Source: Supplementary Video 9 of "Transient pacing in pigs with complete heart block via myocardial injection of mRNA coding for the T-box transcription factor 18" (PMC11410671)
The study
The authors inject synthetic, unformulated mRNA coding for the embryonic transcription factor TBX18 into heart muscle of rats and pigs and test what it does to the heart's electrical activity, with GFP mRNA as control.

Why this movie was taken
It is one of a set of voltage optical mapping movies of rat hearts given GFP or TBX18 mRNA, filmed before and after destruction of the atrioventricular (AV) node. This one is labelled TBX18 mRNA, After AVABL (after AV node ablation). A healthy rat was injected in the left ventricular free wall; 3 days later the heart was removed, Langendorff-perfused and loaded with the voltage-sensitive dye Di-4-ANEPPS. Colour shows the voltage signal over the heart surface; the colour scale is not given. In the paper's matching figure the grey circle marks the injection site. A white star present in the last frame is not explained. Single panel; the printed clock is in ms, running from about 0 to about 284 ms, with overlapping digits. No scale bar.

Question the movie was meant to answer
After AV node ablation, where on the imaged surface does electrical activation begin, and how does it spread?

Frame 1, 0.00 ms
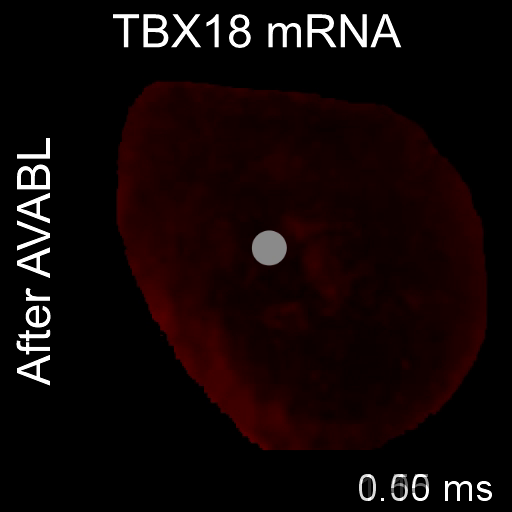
The ventricular muscle is electrically quiet here, its cells at or near resting potential between beats: the Di-4-ANEPPS signal is low over the whole imaged surface, with no steep front separating activated from resting tissue. The slightly higher signal along one margin and in faint patches beside the injection site (grey circle) could be residual repolarization or uneven dye and baseline; one frame cannot show that it is early activation.

Normally the sinoatrial node sets the beat, the AV node relays it, and the His-Purkinje network delivers it from the inner wall, so the outer surface activates almost at once, often at several breakthrough points. Working myocytes, held at a stable negative potential largely by the inward rectifier current IK1, do not fire spontaneously but pass excitation on through sodium current and gap junctions. With the AV node destroyed, the ventricles must rely on a pacemaker below the block, usually a slow Purkinje or ventricular escape focus.

In other work, TBX18 pushed ventricular myocytes toward a sinoatrial-node-like state, with weaker IK1, lower connexin 43 and spontaneous diastolic depolarization. The test is whether the next wave starts near the injected free wall and spreads outward from cell to cell, or arises elsewhere. Nothing here settles that yet.

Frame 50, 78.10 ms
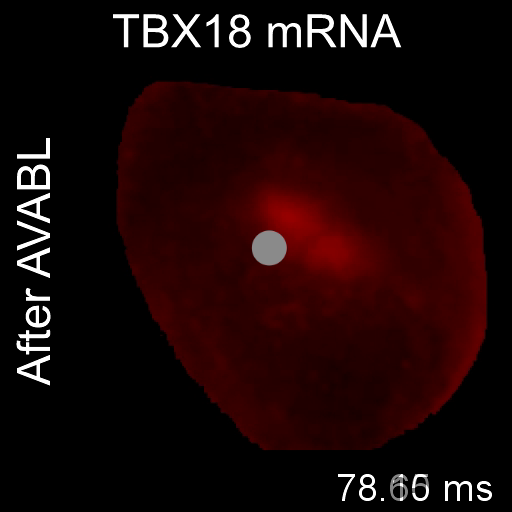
The ventricle is now starting a beat of its own from a local site: myocytes right beside the injection site depolarize while the rest of the imaged surface stays near rest. At about 73 ms no focus stands out. A single site just off the circle rises from about 75 ms, and a second peak follows one to two milliseconds later a little farther away, so the elongated, two-peaked patch grew from one first site. That speed fits sodium-current upstrokes recruiting neighbours through gap junctions. The second peak could reflect faster conduction along fibres or another breakthrough from a deeper source.

A TBX18-induced pacemaker would explain the location, but a Purkinje or intramural escape beat surfacing here could look similar. The signal over much of the ventricle did creep upward from 0 to 73 ms. That rise is broad and reaches the far margin, and the study's GFP heart drifts similarly before its escape beat after ablation, so it is not evidence of a local diastolic ramp.

From about 25 ms one margin brightened, with the signal running along it to a peak near 30-35 ms, then faded without invading the ventricle. In the study's sinus-rhythm recordings the same margin brightens roughly 40-50 ms before the ventricular beat, so this is probably atrial activation at the base. The similar gap here means that one beat cannot prove dissociation. The early signal along the circle-side flank launched no wave.

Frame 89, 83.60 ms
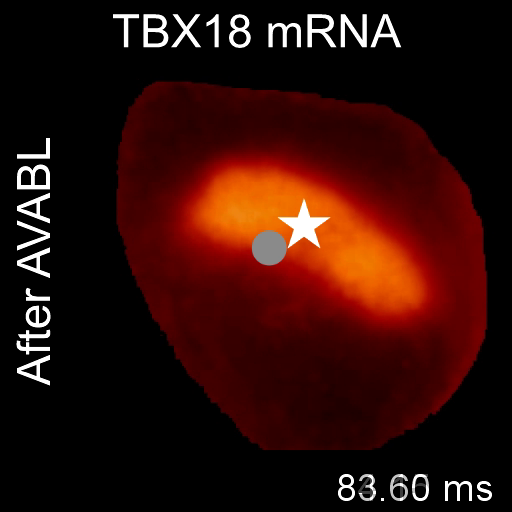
The local beat is now propagating: within about 5 ms the active patch more than doubles in length and becomes a continuous band. It widens too, but gains about twice as much length as width. This anisotropy is expected if the band follows the epicardial fibres, because myocytes have more gap junctions end to end and current crosses fewer cell boundaries that way, though two early peaks in a line would also elongate it. The rest of the surface stays near rest with no second distant breakthrough, which argues against normal, widespread His-Purkinje delivery. In the study's TBX18 sinus-rhythm recording the surface wave starts elsewhere, nearer the end away from the atrial margin, so this beat uses a different exit site.

The star, appearing between the two peaks at about 81 ms, lies within about 5% of the imaged width of the first muscle to depolarize, so it probably marks the authors' earliest activation site, close to the injection circle but not on it. Yet the flanking peaks stay stronger than the muscle between them until the gap fills in. That could mean a deeper source surfacing on either side, or a surface origin whose cells have weaker, slower upstrokes, as TBX18-converted cells might. The spread toward the injection site is slow, but transverse conduction alone could explain it.

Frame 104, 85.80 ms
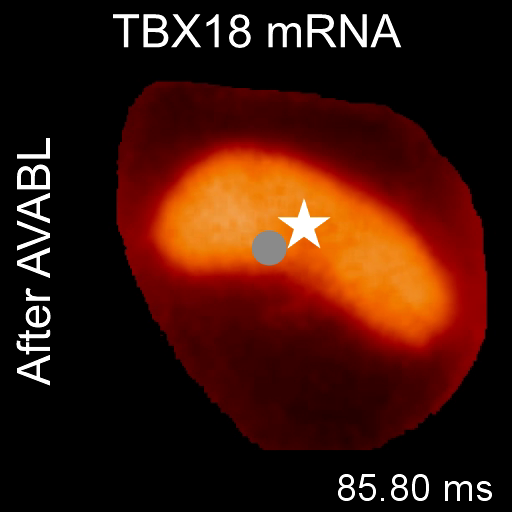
The wave is still recruiting resting myocytes outward, and the active band has swept past the injection site. Within about 2 ms both ends advance, and the lobe beside the injection site also broadens markedly, so spread there is less strongly anisotropic than before. One guess is that the wave has reached muscle with a different fibre direction, or that deeper layers are feeding the surface from below. The steep border fits regenerative sodium-current conduction. The core is still brightening, partly because the dye signal averages cells at several depths.

The two lobes remain stronger than the muscle between them, and the inward-bowed border beside the injection site fills only slowly. A concave front normally gains current from both sides, so this lag hints at slower conduction or weaker upstrokes there, as lower connexin 43 could produce, though two merging breakthroughs or injection injury would also fit. Beyond the far lobe, the margin brightens faintly, probably ahead of the arriving wave, but a separate activation is not excluded.

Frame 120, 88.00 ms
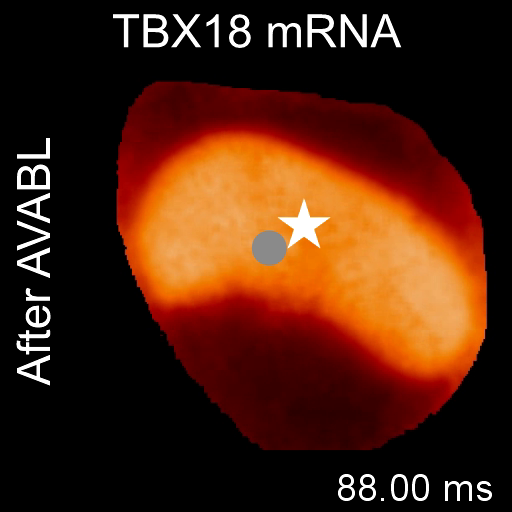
The beat is now invading the ventricle mainly sideways, and its two ends are nearing the margins of the imaged muscle. In about 2 ms both long borders advance, but unequally: muscle beyond the injection site is recruited fastest below the two lobes, while the stretch between them lags. The concave border therefore deepens instead of filling in, strengthening the case for slower conduction or later arrival there. Injection injury, fibre direction or reduced coupling in TBX18-expressing cells could each cause this.

The muscle by the star, among the first to activate, still gives a weaker signal than the later-activated lobes. Slow upstrokes in converted cells would fit. So would a surface origin whose deeper layers fire later, or simply uneven dye response.

The main front has now run into the faintly bright far margin, which makes a separate activation there less likely. No activated region has begun repolarizing, and both remaining flanks are still largely at rest.

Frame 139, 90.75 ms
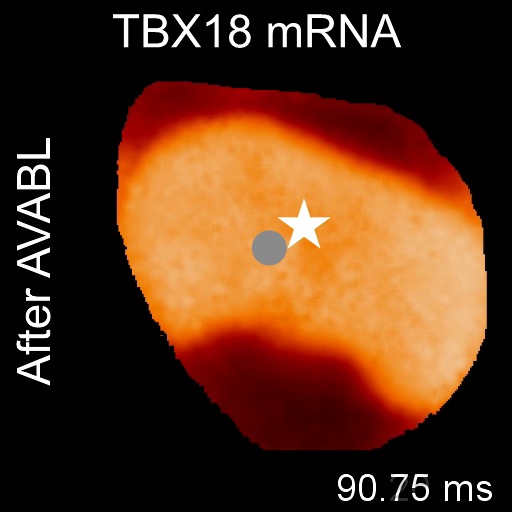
The wave has now run the full width of the imaged ventricle: both ends reach the margins, leaving two separate pockets of resting muscle that the fronts are closing from one side each. Neither pocket shows a breakthrough of its own, so this surface is still being activated by one spreading wave rather than by distributed Purkinje input.

The border beyond the injection site stays concave, but its stretch nearest the circle now advances about as fast as the muscle below the lobes. This revises my last note: the lag there is no longer growing, so it looks more inherited from late early spread than from persistently slow conduction. The slowest stretch is now a shoulder toward the far lobe, where a sharp bend forms, perhaps from fibre direction.

Muscle around the star has brightened toward lobe level, leaving a weaker patch beside it. A delayed rise fits slow upstrokes or later-firing deeper layers better than uneven dye alone. No repolarization is visible.

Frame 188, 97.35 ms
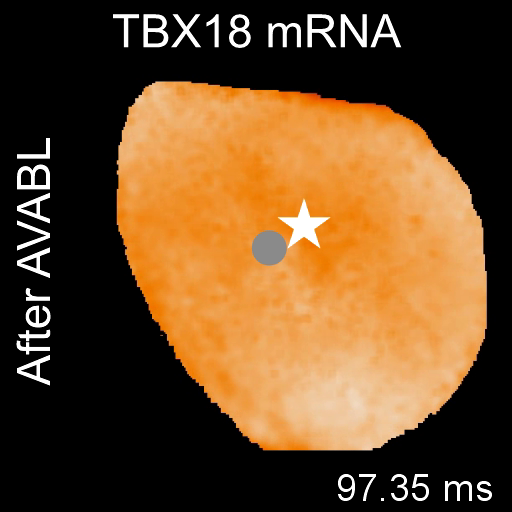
The ventricular wave has now captured essentially the whole imaged surface, about 20 ms after the focus became distinct beside the injection site. Both resting pockets shrank steadily from their activated borders and were gone without firing on their own. The thin strip along the margin on the star's side also fired, at about 94-95 ms and so among the last, but its signal stays weak. By one measure (from 2% to 95% of the surface active) this sweep takes about 14 ms, against about 4 and 8 ms for beats in the study's two sinus-rhythm hearts and about 7 ms for its GFP escape beat after ablation. The slow sweep fits mainly muscle-to-muscle conduction with little Purkinje help. It does not tell a TBX18 pacemaker from another focus that starts in working muscle.

The concave border nearest the circle narrowed to a small notch and was erased by about 94 ms, as expected when neighbouring fronts feed current from both sides. This supports an inherited delay; the shoulder toward the far lobe persisted longer.

Muscle around the star and along the flank beside the injection site is already dimming, while late-activated muscle is strongest. That is probably early repolarization following activation order, because rat myocytes have a large transient outward potassium current and little plateau.

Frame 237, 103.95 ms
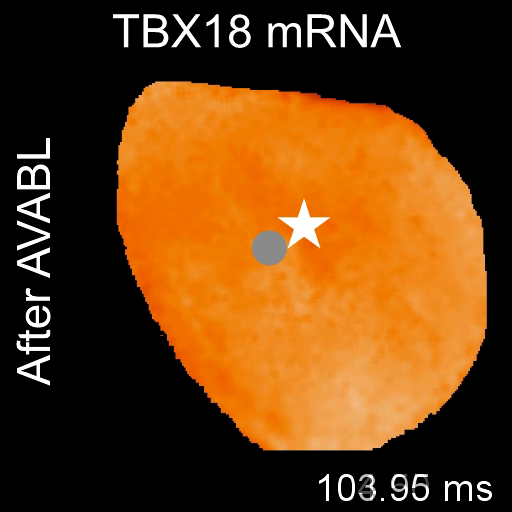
The whole ventricular surface has moved from activation into repolarization. Over about 7 ms the signal falls smoothly and almost everywhere at once, without the steep border that the upstroke had. Each myocyte is probably shedding charge through its own potassium currents, mainly transient outward current, as sodium and L-type calcium channels inactivate. Gap junctions would smooth differences between neighbours.

Activation order still shows in part: muscle around the star is low, while the late-captured region farthest from it remains highest. But the flank margin on the circle side, which the wave reached after the focus, is now as low as the core. Shorter local action potentials or a smaller optical signal there must also contribute.

The thin, weak strip on the star's side drops with the rest, so it has no prolonged depolarization of its own. Its low amplitude probably comes from its position at the tissue edge, where little ventricular muscle may contribute. No muscle near the injection site re-excites or stays conspicuously depolarized.

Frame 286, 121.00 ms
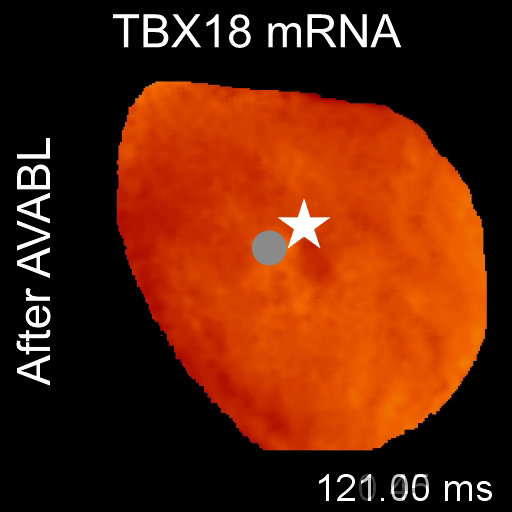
The ventricle continues to repolarize as a broad, graded recovery with no steep travelling border. Over 17 ms the signal falls everywhere yet stays above the level before the beat, so recovery is far slower than the upstroke. Outward potassium current is probably only modestly exceeding the waning inward calcium and sodium-calcium exchange currents, as in the slow tail of other rat action potentials. Contraction could distort this phase if motion was not suppressed.

Activation order now explains less. The late-captured region farthest from the star has lost most of its lead, while the flank on the circle side is lowest and the opposite margin highest. Regional differences in potassium current, and so in action potential duration, probably shape this gradient.

A small patch beside the star stands out as low. Because it was also weak during activation, low optical amplitude or injection injury may contribute alongside early recovery. No focal re-excitation appears.

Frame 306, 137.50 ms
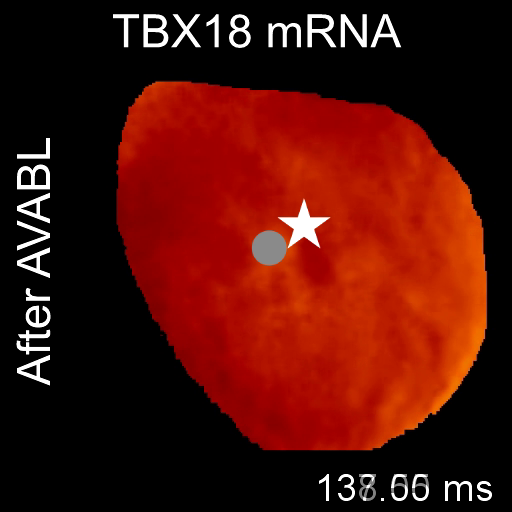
The ventricle is moving deeper into repolarization, and recovery is now clearly uneven. Myocytes on the flank beyond the injection site reach a low signal first; over about 16 ms this low region broadens inward toward the circle, while a second low area grows along the margin above the star. The edges are diffuse, so this is probably regional differences in recovery time, softened by gap junctions, rather than a conducted wave.

The early-activated muscle around the star is not the first to recover, further weakening activation order as the explanation. Inward rectifier IK1 normally helps complete repolarization, so weaker IK1 in TBX18-expressing cells could delay it. Muscle below the circle does stay somewhat higher than the flank, but it also lies along the general gradient.

The far margin on the star's side remains highest, from longer action potentials or residual motion at the edge. The low patch beside the star persists, and no new focus or upward diastolic ramp appears.

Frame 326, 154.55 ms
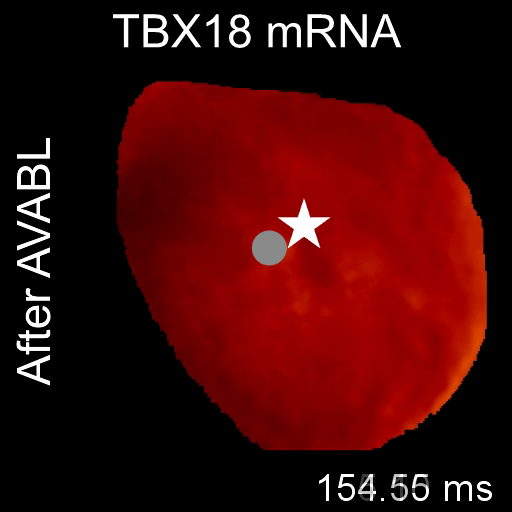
Most of the ventricle is now in late repolarization, about 77 ms after the focus appeared, and the flank beyond the injection site leads. The signal falls across the whole surface over 17 ms. On that flank a low core deepens at the margin and broadens inward without a sharp edge, so neighbouring myocytes are probably finishing recovery at graded times. As they approach rest, IK1 normally takes over and pulls the membrane toward the potassium equilibrium potential.

Small islands of higher signal persist below the circle and on the far side of the low patch by the star. Weaker IK1 in TBX18-expressing cells could slow recovery there, but another island lies well away from the injection site, so this is not specific evidence. The low patch itself is blending in as its surroundings fall, which fits low optical amplitude or early recovery. The opposite margin still lags, and no focus or rising diastolic ramp appears.

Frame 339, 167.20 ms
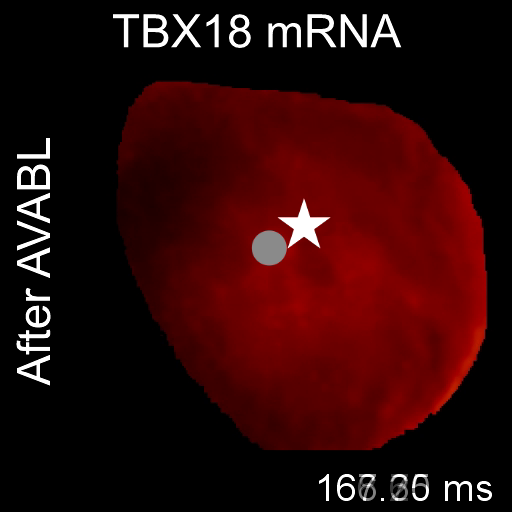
The ventricle is approaching the end of repolarization about 90 ms after the focus appeared, and recovery still has no conducted front. Over 13 ms the signal falls smoothly everywhere. The low core on the flank beyond the injection site deepens and spreads inward, the margin above the star follows, and muscle toward the lower margin also drops. The flank cells are probably closest to rest, where IK1 would hold them.

The small islands have largely melted into one broad, slower-recovering area around and below the star and circle, extending toward the far side. This modifies my earlier view that muscle below the circle merely sits along a flank-to-margin gradient: it now exceeds its surroundings on several sides. Weaker IK1 in TBX18-expressing cells could prolong recovery there. But the study's two GFP recordings, before and after ablation, also keep a higher late signal around their injection circles than in the muscle farther out. TBX18 is therefore not needed to explain it; regional action potential duration, the injection itself or stronger optical signal from the centre fits as well.

The opposite margin's lagging strip shrinks to its lower part. No focus or diastolic ramp appears.

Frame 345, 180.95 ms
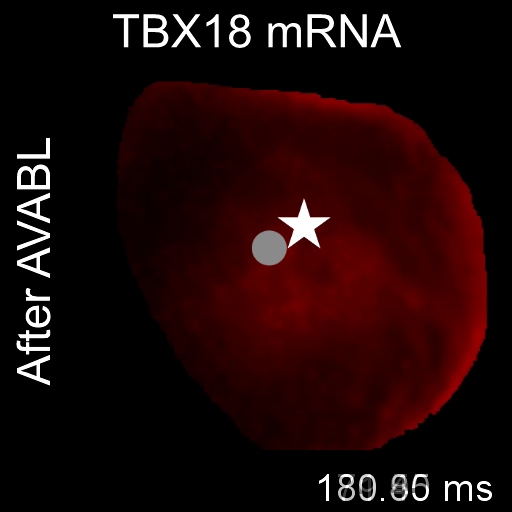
Most of the ventricle is now close to rest, about 100 ms after the focus appeared, with outward potassium current probably completing recovery and IK1 increasingly holding the cells there. The signal falls smoothly over 14 ms, and the low regions on the circle-side flank, above the star and toward the lower margin join around a shrinking central area. That area, below and beside the star and circle, still recovers last among the interior muscle. Weaker IK1 in TBX18-expressing cells could slow it, but it extends beyond the circle and is falling rather than ramping up.

The margin above the star breaks the trend: from about 177 ms a narrow strip there brightens quickly, starting along the middle of the edge and moving toward the star's side. The same edge brightened in the same order about 150 ms earlier, before the ventricular beat. A repeated, travelling signal fits atrial activation at the base better than edge motion as the muscle relaxes, though motion is not excluded. An interval of 150 ms would be a fast atrial pace, since the study's TBX18 heart in sinus rhythm beat about every 267 ms, so the atrial source is uncertain. The strip has not invaded the ventricle. The far margin still lags but keeps dimming.

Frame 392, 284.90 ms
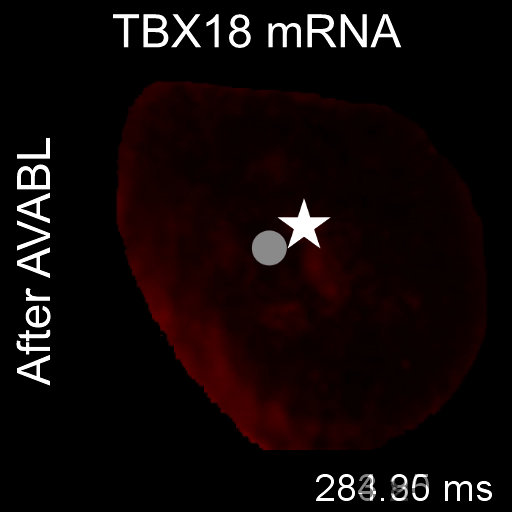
The ventricle has finished repolarizing and is back in electrical diastole. Most muscle falls close to baseline by about 198 ms, the central area fades more gradually, and the far margin lags until about 250 ms. The strip above the star peaks near 183 ms and fades. No ventricular beat follows in the next 100 ms, although the ventricle has recovered. If the strip is atrial, this activation was not conducted, as expected after AV node ablation.

From about 235 ms, an elongated patch just below the star slowly brightens. That is where a diastolic ramp from weakened IK1 and pacemaker currents would be expected in TBX18-converted cells. But the circle-side flank, away from the focus, starts sooner and brightens about as much or more, while the opposite margin dims. The patch is also the one that gave a weak signal throughout the beat, so its optical signal may simply be unusual. The study's GFP heart after ablation shows a similar flank brightening that subsides without a beat. This favours relaxation movement or baseline drift, and the pattern closely resembles the quiet opening frame, so pacemaking is only a possibility.

No second wave follows within about 207 ms of the focus, so the rhythm cannot be measured. The movie shows one beat emerging beside the injection site and spreading through muscle. In the GFP heart after ablation both beats began far from its injection site, which supports a TBX18 effect, but one heart of each kind and one beat here cannot prove it.

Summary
With the AV node destroyed, the ventricles must generate beats below the block. Working myocytes then relay each beat, with sodium current driving the upstroke and gap junctions exciting neighbours. The ventricle is quiet at 0 ms. A margin that is probably atrial brightens near 30-35 ms. From about 75 ms myocytes at one site beside the injection circle depolarize, and a second peak follows within about 2 ms. By 83.60 ms the peaks join into a band, probably aligned with the epicardial fibres. The band sweeps past the injection site by 85.80 ms, reaches the margins at both ends by 90.75 ms, and captures essentially the whole surface by 97.35 ms, a slow sweep without distant breakthroughs. Repolarization is broad and has no steep front. It is general by 103.95 ms and clearly uneven by 137.50 ms, with the circle-side flank leading. Most muscle is near rest by about 198 ms, although the far margin lags until about 250 ms. The probable atrial margin fires again near 183 ms, and no ventricular beat follows by 284.90 ms.

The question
Activation begins beside the injection site, slightly off the grey circle and almost at the star, at one site that quickly becomes a two-peaked focus. It spreads fastest along the focus's long axis to both margins, then sideways until the fronts close both resting pockets. The 78.10, 83.60, 85.80, 90.75 and 97.35 ms frames show this. For the imaged surface and this one beat, the movie answers clearly. It answers only partly where the beat truly originates: a deeper source could surface here, and the back of the heart is unseen. The study's other movies sharpen the contrast. In sinus rhythm the TBX18 heart's surface wave starts far from the circle, and in the GFP heart after ablation both beats start far from the circle too. This supports a TBX18-linked origin but cannot prove it. A ventricular escape focus could look similar, and another group found that long-term AAV-delivered TBX18 did not pace rats with AV block (PMC13318123).

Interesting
First, muscle at the origin gives a weaker, slower-rising signal than the flanking lobes. Slow upstrokes in converted cells, an intramural source or injection injury could explain it. Weaker sodium channel, connexin 43 and IK1 expression, reported with TBX18 (PMC13318123), would fit. The pattern is clear; the cause is uncertain. Microelectrode recordings there, transmural mapping and TBX18 and connexin 43 staining, compared with GFP hearts, would separate these.

Second, the margin that probably belongs to the atria fires twice about 150 ms apart, in the same order along the edge. The ventricle beats about 45 ms after the first event, which resembles conduction, but does not answer the second. I am fairly confident that the signal is atrial, because the same margin precedes the sinus beats in other movies. Whether the ventricular beat is independent needs longer recordings with atrial electrograms.

Third, two features that could be read as pacemaking or weak IK1 have controls against them. The centre around the circle recovers late, but it does so in GFP recordings too. A patch below the star brightens after about 235 ms, but so does the distant circle-side flank, and a GFP heart shows similar flank drift without a beat. Confidence that either is specific to TBX18 is low. Motion-corrected recordings, microelectrodes and block of the pacemaker current If would show whether a real ramp precedes each beat.

